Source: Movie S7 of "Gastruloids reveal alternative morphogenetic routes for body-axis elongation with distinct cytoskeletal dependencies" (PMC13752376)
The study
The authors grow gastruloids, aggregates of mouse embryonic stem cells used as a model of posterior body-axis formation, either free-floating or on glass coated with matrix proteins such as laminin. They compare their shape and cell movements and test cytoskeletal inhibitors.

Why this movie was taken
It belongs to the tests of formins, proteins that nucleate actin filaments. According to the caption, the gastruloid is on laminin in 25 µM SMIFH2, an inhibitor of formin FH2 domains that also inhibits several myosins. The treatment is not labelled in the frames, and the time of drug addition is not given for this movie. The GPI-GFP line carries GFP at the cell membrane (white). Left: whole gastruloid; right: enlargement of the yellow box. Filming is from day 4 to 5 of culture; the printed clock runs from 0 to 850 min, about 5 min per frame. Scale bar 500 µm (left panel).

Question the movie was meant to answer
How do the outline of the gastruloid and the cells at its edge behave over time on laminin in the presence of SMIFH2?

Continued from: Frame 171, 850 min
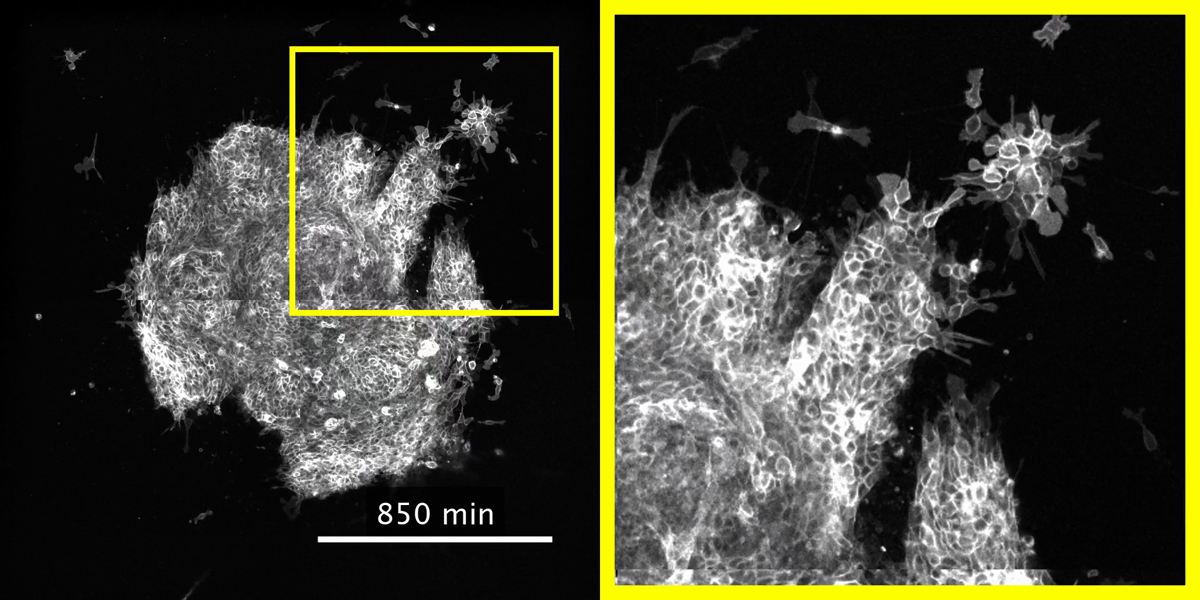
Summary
Gastruloid cells on laminin balance two activities: edge cells protrude and pull on the substrate, while neighbours cohere and contract into compact groups. At 0 min the gastruloid is already a spread, roughly round sheet, with rosette-like clusters among stretched cells. By 220 min a cord of aligned cells ties a pointed corner to neighbouring tissue, and by 325 min clefts open along stretched bridges. The upper bridge breaks by 380 min and the strand to the oval cluster is gone by 450 min, leaving a tongue. By 535 min the tongue has become compact behind fan-tipped leaders. The leaders form a nearly separate island by 705–790 min, then regain a narrow chain to the tongue by 840–850 min. Single cells leave, touch, part and sometimes return throughout. Elsewhere, the rim beyond the oval cluster frays into strands and loose cells from about 555 min, and a notch deepens opposite the tongue (705 and 850 min). The gastruloid becomes lobed but stays about 800 µm wide and loses roughly 5–8% of its area. Branched-actin protrusion, adhesion and residual contractility probably drive this, but GPI-GFP shows only membranes.

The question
The outline changes from nearly round (0 min) to notched and lobed (535–850 min), without net spreading or a single elongation axis. Edge cells remain active: they extend fan-tipped stalks, retract them, exchange neighbours and sometimes escape (30, 475 and 755 min), while an outlying group partly separates and reconnects (705–850 min). An untreated gastruloid on laminin in the same study differs in outline: it begins with broad tongues, lengthens them by roughly 80–160 µm and gains about 12% in area over a similar time. Here the solid tongue gains no net reach and only the thinly linked island lies farther out. The untreated edge also bears fan-tipped stalks, isolated cells and a small detached island, so these are not specific to SMIFH2. A gastruloid treated with CK666, an Arp2/3 inhibitor, still extends a thick tongue. SMIFH2 may therefore impair sustained, cohesive tongue extension more than single-cell motility. This remains tentative: one gastruloid is shown, the untreated one already had tongues when filming began, the time of drug addition is unknown, and SMIFH2 also inhibits myosins (PMC8121067).

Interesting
First, compact polygonal clusters repeatedly separate from stretched, motile cells (220–705 min). This may reflect epithelial and mesenchymal-like states, or differences in tension. The sorting is clear; cell identity is a guess. Staining for E-cadherin, N-cadherin, Brachyury and Sox2, with cell tracking, would test it.

Second, the island radiates stalks in all directions yet drifts only about 25 µm between 705 and 850 min, far less than single cells move. Balanced outward traction could hold it in place; I am moderately confident. Traction force microscopy, and laser cutting of stalks on one side, should show whether it then moves the other way. The oval cluster tapers with no strand attached at 850 min, so shape alone cannot report tension.

Third, rounded cells end differently. One beyond the island rounds by 720 min and becomes two equal bodies by 765–770 min, almost certainly a division on an ordinary timescale. Another near the tip probably divides after about 60–75 min of rounding (380–455 min). A probable former spindle cell instead blebs from about 465 to 570 min, then re-spreads without distinct daughters. Transient stress or a failed division is plausible, with low confidence. The blebs suggest that cortical contraction persists. A nuclear H2B reporter, compared across vehicle, SMIFH2, selective myosin inhibition and formin knockdown, would tell these apart.

